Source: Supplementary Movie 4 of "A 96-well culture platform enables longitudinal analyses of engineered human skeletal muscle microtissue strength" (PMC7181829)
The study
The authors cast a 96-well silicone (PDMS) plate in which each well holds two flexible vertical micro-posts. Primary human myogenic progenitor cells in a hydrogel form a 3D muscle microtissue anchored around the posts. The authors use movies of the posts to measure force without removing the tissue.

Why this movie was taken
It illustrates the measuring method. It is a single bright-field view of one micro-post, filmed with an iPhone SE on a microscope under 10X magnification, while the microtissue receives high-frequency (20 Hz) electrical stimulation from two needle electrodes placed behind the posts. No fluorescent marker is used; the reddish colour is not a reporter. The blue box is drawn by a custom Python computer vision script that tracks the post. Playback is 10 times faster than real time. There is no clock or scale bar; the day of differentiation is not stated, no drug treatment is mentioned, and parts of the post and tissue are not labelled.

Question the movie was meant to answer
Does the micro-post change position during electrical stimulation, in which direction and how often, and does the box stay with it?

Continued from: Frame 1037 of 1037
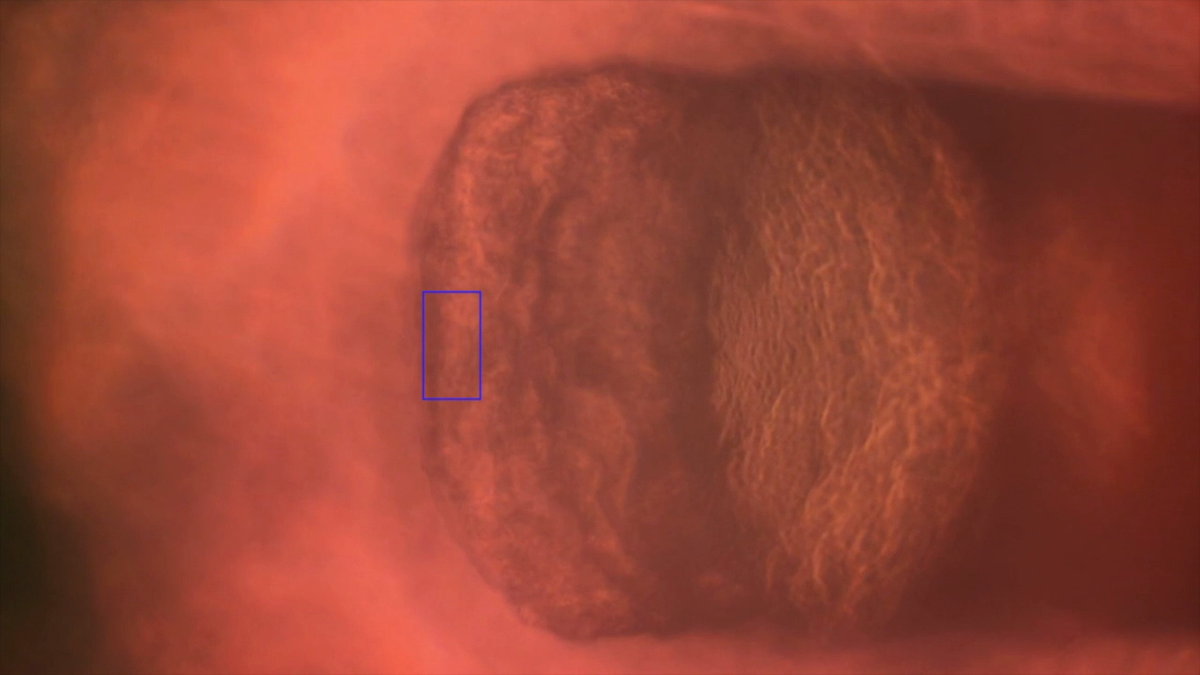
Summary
Human myotubes in a hydrogel shorten against an elastic silicone post, whose bending reports their force. Electrical pulses should depolarise the myotubes and release calcium, so that cross-bridges form and 20 Hz twitches fuse. From frame 241 to about 263 the tissue was at rest. It then contracted five times, starting near frames 264, 420, 582, 734 and 913 and peaking near 313, 473, 635, 783 and 971. Each time the post moved quickly, crept to a peak, then recoiled as the muscle relaxed. Measured from rest, the pulls were about 1.0, 0.98, 0.91, 0.86 and 0.82 of a box width. Four much smaller pulls appeared between the later contractions. At frame 1037 the post was still creeping back toward rest. Times are frame numbers because no recording rate is given.

The ridged face is probably the post's end. The rough body under the box is probably tissue looped around the post, although neither is labelled. Both moved by nearly the same amount while the surroundings stayed still, so the contraction reading does not depend on which is which.

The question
Yes: the post region moved toward the tissue band, presumably toward the other post, five times between frames 241 and 1037, and recoiled each time. The box followed every pull, but not perfectly. Its resting position shifted toward the tissue by about 0.17 of a box width by the end, whereas the post itself was only about 0.1 from its start and still recoiling. The box also slipped along the edge by about 0.14 of its width. It moves in coarse steps, so it understates the small movements and stopped before the last recoil had finished.

The movie answers direction, count and tracking clearly. The caption calls the movements five tetanus contractions, but no stimulus marker is shown, individual 20 Hz twitches are not resolved, and displacement is not calibrated to force.

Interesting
1. Contraction weakened step by step. The fifth pull was about four-fifths of the first, and the fastest part of the rise was about a third slower from the third pull onward. Peak positions fell too, so a raised baseline is not the explanation, and time to peak stayed similar. Prolonged stimulation can fatigue engineered muscle (PMC9126583), and repeated tetani lowered force in another human model (PMC11464147). Electrode effects or hydrogel changes could also contribute. I am fairly sure of the decline, not its cause. Record calcium and force together, and test recovery after long rests.

2. Four small pulls, each about a twelfth to a fourteenth of a box width, peaked near frames 568, 725, 861 and 903. Each rose quickly and decayed more slowly, and one faded completely without a full contraction, so they are not just the start of a strong pull. They may be spontaneous contractions, weak activation of the most excitable myotubes, or a mechanical disturbance. Confidence is high that they occurred and low about the cause. Record stimulus timing with calcium imaging, and repeat with contraction blocked.

3. Recoil was much slower than the rise: half the pull developed in about 7 to 9 frames, but half was lost only 24 to 32 frames after the peak. At 30 frames per second and tenfold playback, that is roughly 3 seconds against 8 to 11 seconds, slow for calcium reuptake alone. A related tissue under acetylcholine took almost 25 seconds to return to rest after its tetanus began (PMC7906603), but there the drug stayed in contact with the muscle. Hydrogel viscoelasticity, fading force during continuing pulses or immature reuptake could contribute. I am fairly sure of the asymmetry, not its cause. Measure calcium and displacement together, and stretch and release unstimulated tissue.

